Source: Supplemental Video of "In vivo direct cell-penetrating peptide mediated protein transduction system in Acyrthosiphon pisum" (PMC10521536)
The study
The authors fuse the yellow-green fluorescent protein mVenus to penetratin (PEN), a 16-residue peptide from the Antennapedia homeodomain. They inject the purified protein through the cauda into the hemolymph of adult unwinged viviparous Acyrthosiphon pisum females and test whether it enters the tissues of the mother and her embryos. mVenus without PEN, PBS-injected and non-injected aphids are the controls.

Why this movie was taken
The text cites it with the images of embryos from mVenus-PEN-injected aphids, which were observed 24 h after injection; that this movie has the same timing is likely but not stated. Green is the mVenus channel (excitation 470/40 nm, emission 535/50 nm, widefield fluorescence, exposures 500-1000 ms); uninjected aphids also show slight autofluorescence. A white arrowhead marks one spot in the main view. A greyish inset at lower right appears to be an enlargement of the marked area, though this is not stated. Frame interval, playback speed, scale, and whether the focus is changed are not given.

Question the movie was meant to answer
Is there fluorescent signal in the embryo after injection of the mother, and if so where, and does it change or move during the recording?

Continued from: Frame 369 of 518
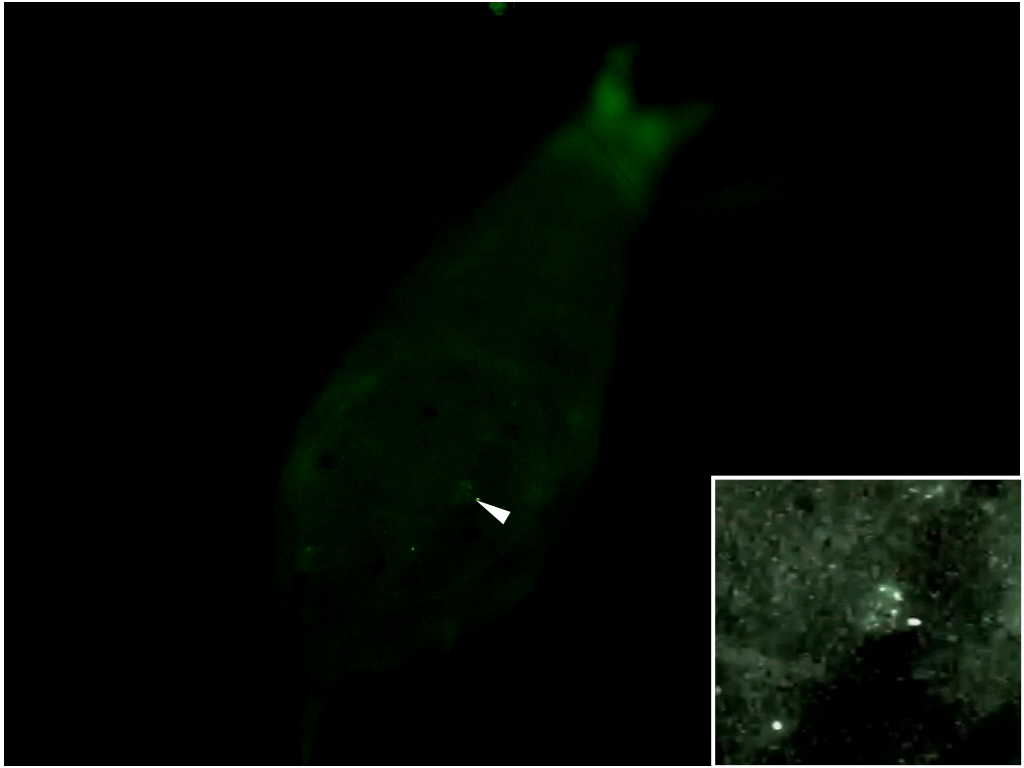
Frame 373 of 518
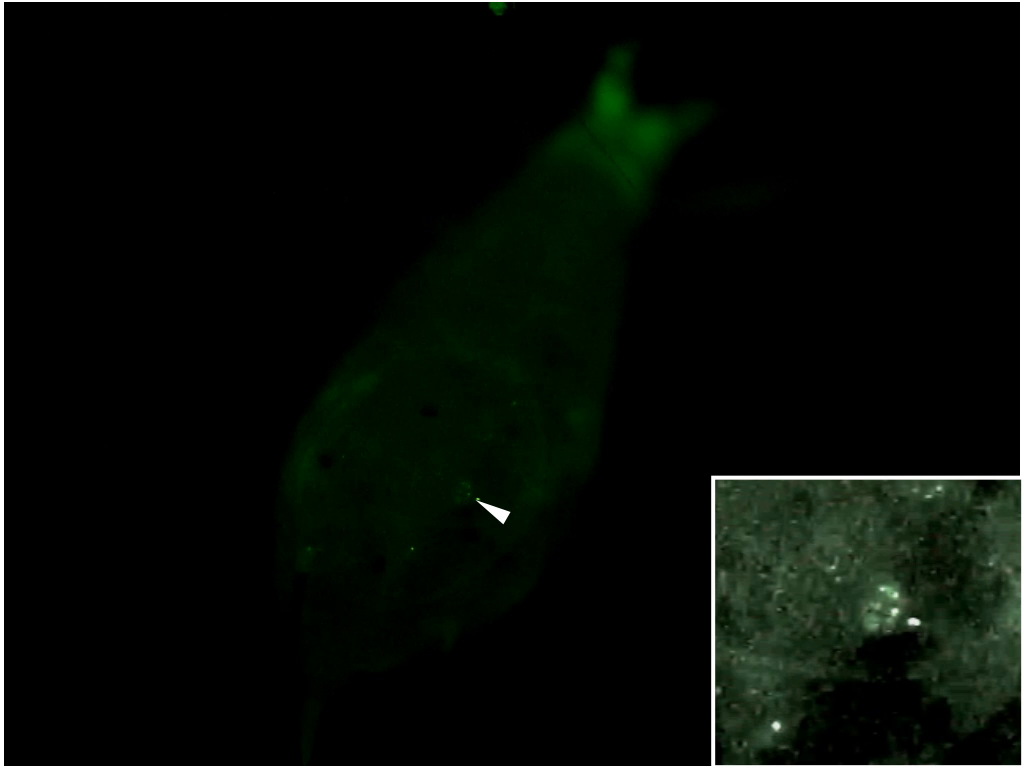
Nothing new happens in the tissue: this is the step from the first to the second image of the opening again. The patch's grains become more separate along the headward edge and the side facing the marked spot, and the small group of puncta headward of the patch stands out better, while the marked and distant spots stay put.

The body brightens and the tissue texture sharpens over the whole view in the same step, so this is a change of the image and not sudden uptake or vesicle traffic. It differs from the later exchanges of bright grains within the patch, in which the surroundings kept their brightness. The clearer view fits several separate granules, perhaps vesicles within one cell or a small group of cells, but does not show whether they contain mVenus-PEN.

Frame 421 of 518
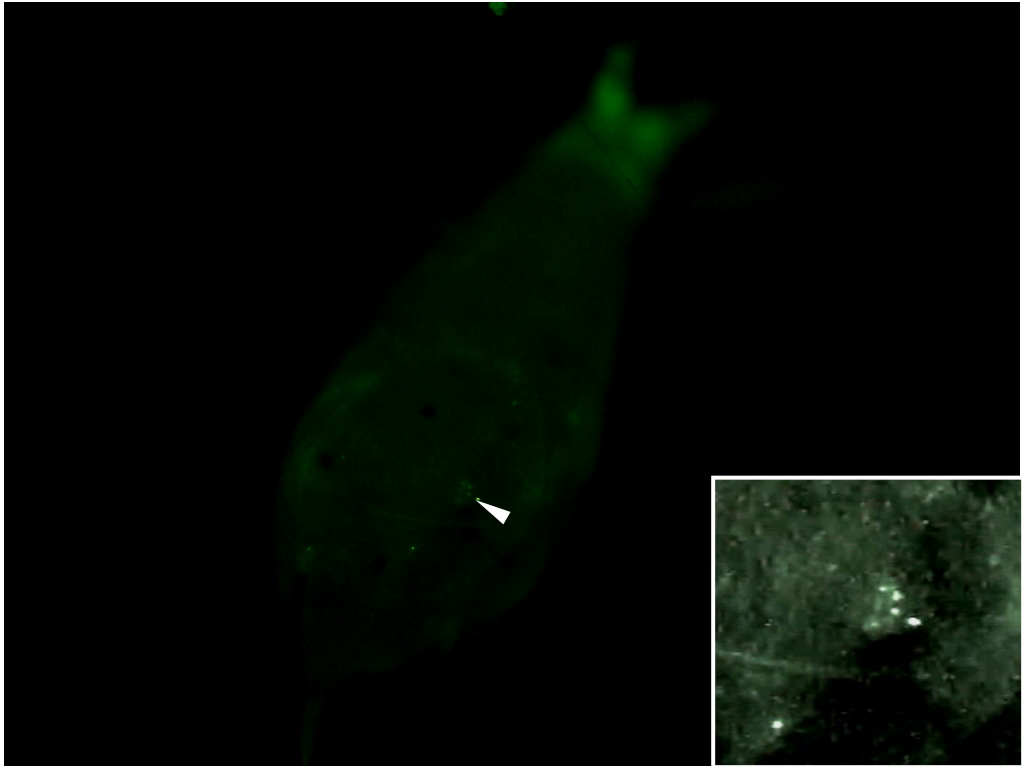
The tissue shows its opening behaviour a second time, image for image, so these changes add no independent evidence. Granules in the patch stay within the same rounded outline: those on the side away from the marked spot first brighten while the headward grain fades, then the far ones weaken again and a bright grain returns on the headward edge. Meanwhile the strand sharpens gradually in place and the small puncta headward of the patch fade, while the marked and distant spots hold still.

The biology remains as before. The patch fits granules confined in a cell or small compartment, in which signal passes from one side to the other without leaving. The strand's gradual appearance could be a slow depth change or the video settling after a blank frame, since it follows one in both runs. No mVenus-channel signal visibly spreads from the patch, and its source, mVenus-PEN or autofluorescence, stays open.

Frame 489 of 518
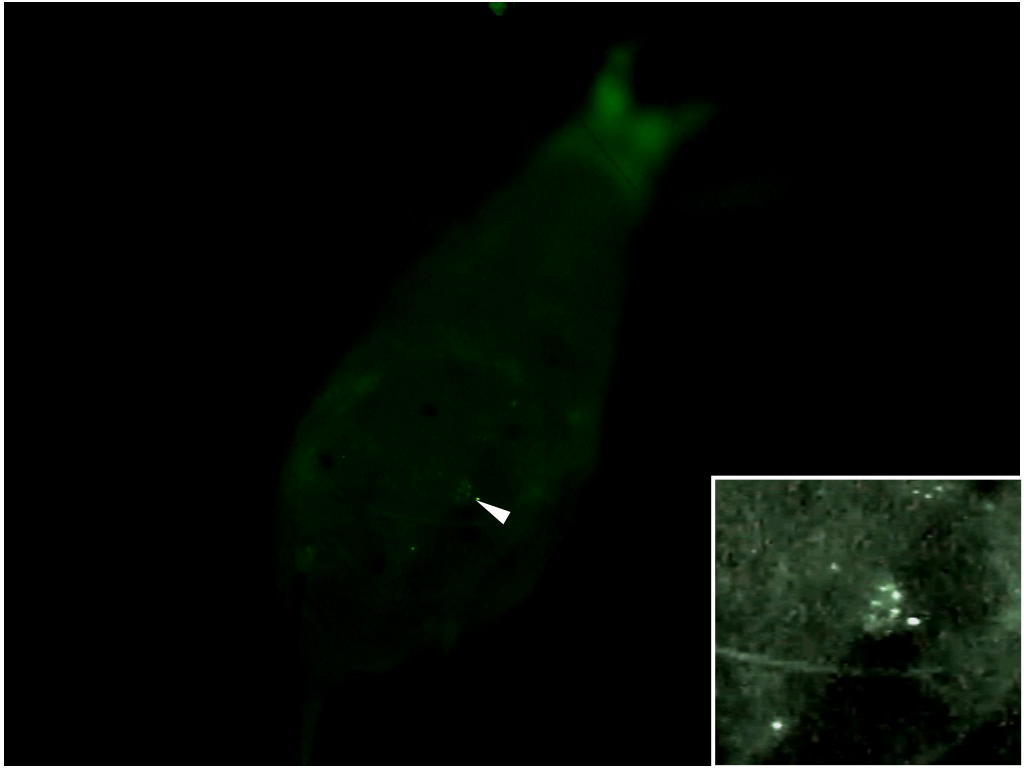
The replay now repeats the first exchange inside the patch. The grain on the headward edge strengthens until 469; at 473 it is gone and a grain stands out on the side away from the marked spot, and by 477 that one has gone too, leaving finer grains across the rounded area. The far grain lights up again at the very end, this time with the headward grain still bright, so the two sites can be lit together and a single shuttling granule does not explain every image.

A spot headward of the patch appears in the same image at 473 and vanishes by the next. Because a spot later persisted in exactly that place in the first run, it is more likely a fixed structure coming briefly into view than an escaped granule. Another small spot beside the patch flickers in place. The group of grains headward of the patch strengthens and varies within one small area.

The strand sharpens and can be followed across the dark area. A continuous fibre such as a trachea or muscle, or the edge of an embryo, would look like this. The marked and distant spots stay fixed, and whether any puncta hold mVenus-PEN remains open.

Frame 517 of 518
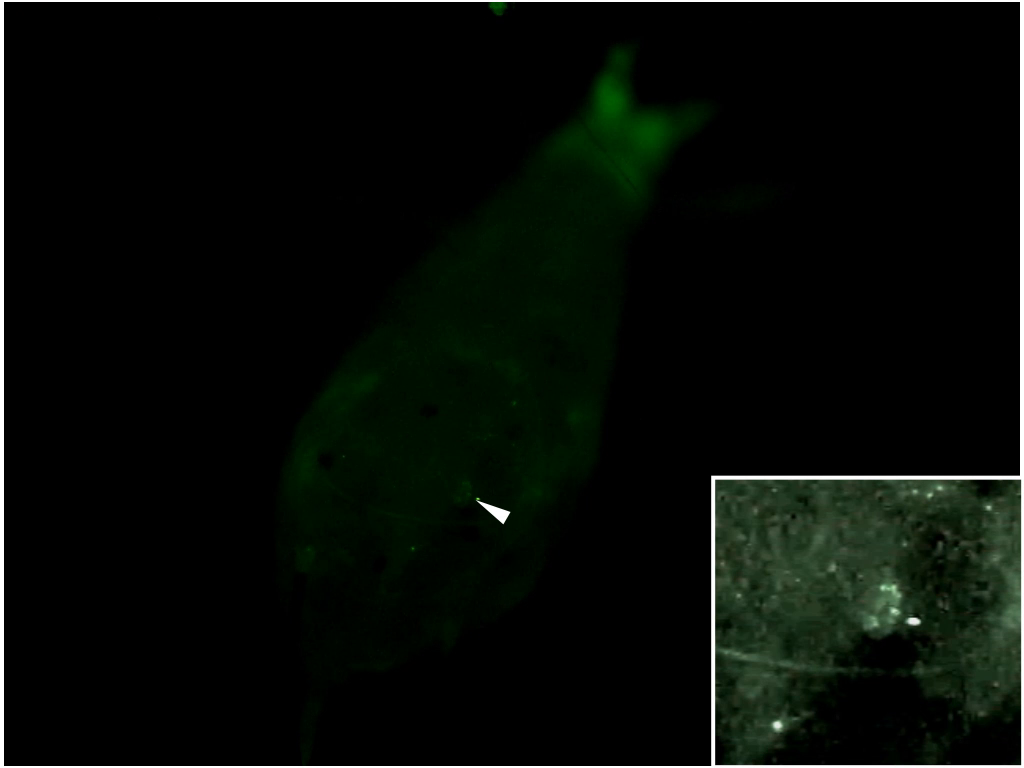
The granules are still rearranging inside the same bounded compartment, with no net movement of fluorescent material out of it. The far-side grain has gone and the headward grain weakens, recovers, then fades again by 513 to 517, leaving finer, more even grains around the rounded area, while the marked and distant spots hold still. The headward group varies in place, and the strand stays visible throughout. This repeats the same images from the first run, so it again adds no independent evidence.

The small spot beside the patch drops out early. It lies at a place where a spot recurs through the first run, so it is probably a faint fixed structure near the limit of detection and not a passing particle.

The movie ends partway through the replay, showing localized puncta with changing local patterns but no visible spread into surrounding tissue. That would fit mVenus-PEN held in endosomes or lysosomes, as with GFP-penetratin in cultured cells [PMC6472342]. Autofluorescent granules remain possible; matched controls and optical sections would be needed to show delivery into embryonic cells.

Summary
Penetratin, a basic peptide, could help mVenus in the mother's hemolymph enter cells; GFP-penetratin in cultured cells stays mostly in endosomes [PMC6472342]. To reach an embryo, the protein would also have to cross its follicular epithelium. In this movie the abdomen carries a few sharp puncta and a rounded patch of granules over a faint body glow.

Real times are unknown, so I give frames; each recorded image is held for four. From 3 to about 75 a strand sharpens, through depth change or the video settling. From about 107 to 271 a bright grain on the patch's headward edge repeatedly weakens as one appears on the opposite side (107, 167–171, 255, 267–271), while the marked and distant spots stay fixed. From 275 to 361 the bright grains stay on the headward edge and tailward margin and the patch brightens. The view goes dark at 362–367. Frames 368–518 replay frames 2–152, so only the first run of 90 images is evidence.

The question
The movie answers partly. Fluorescent signal is present in the abdomen as the marked spot, the granular patch and the distant spot. It changes mainly inside the patch. When the bright grain switches sides, one site gains about what the other loses and the neighbours do not change, which favours a granule moving between two positions in a small compartment. Local tissue movement that brings different granules into focus could look similar. The patch's signal above its surroundings rises by about three quarters from the start to 361 while the distant spot keeps its total light. Gathering granules, a local depth change or uptake could cause this. No long-range transport or release is evident.

The movie cannot show that the signal is mVenus-PEN, because uninjected aphids autofluoresce and no control is shown. Widefield light also cannot place it inside embryonic cells. The projecting antennal bases, cauda-like point and cornicle-like tube suggest a whole aphid, and the dark discs in its abdomen could be embryonic eyes, so signal seen here may lie in the mother's own tissue, in front of her embryos.

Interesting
1. A bright grain alternates between two sites and then stays at one (107–275). It could be an endosome or lysosome shuttling and becoming tethered, a loose granule in a fluid space, or tissue pushed by gut or heart movement; a spot outside the patch lights up at 107 and 167–171 too. Confidence that the alternation is real and local is high, in its cause low. Track granules in timed confocal stacks with a lysosomal dye, and compare fixed tissue and cytoskeletal inhibitors.

2. Granules concentrate in a patch about 4% of the body length across. In an adult about 3 mm long that would be roughly 100 µm, larger than one phagocytic hemocyte. Pea aphid granulocytes, 10–20 µm across, take up injected beads and form aggregates, and spherulocytes, probably sessile under the cuticle, reach 20–100 µm and hold coloured spherules [PMC3407134]. The grains could thus be protein-filled hemocytes or natural spherules as well as endosomes. Confidence in the clustering is high, in cell identity low. Use anti-mVenus staining with cell markers, spectral imaging, and mVenus-only and uninjected mothers.

3. A thin continuous strand crosses the abdomen near the patch (121). It could be a trachea, muscle fibre, tissue fold or the edge of an embryo, visible by autofluorescence or bound protein. Confidence that it is a real structure is fairly high, in its identity low. Stain for chitin and actin and take optical sections in injected and control aphids.

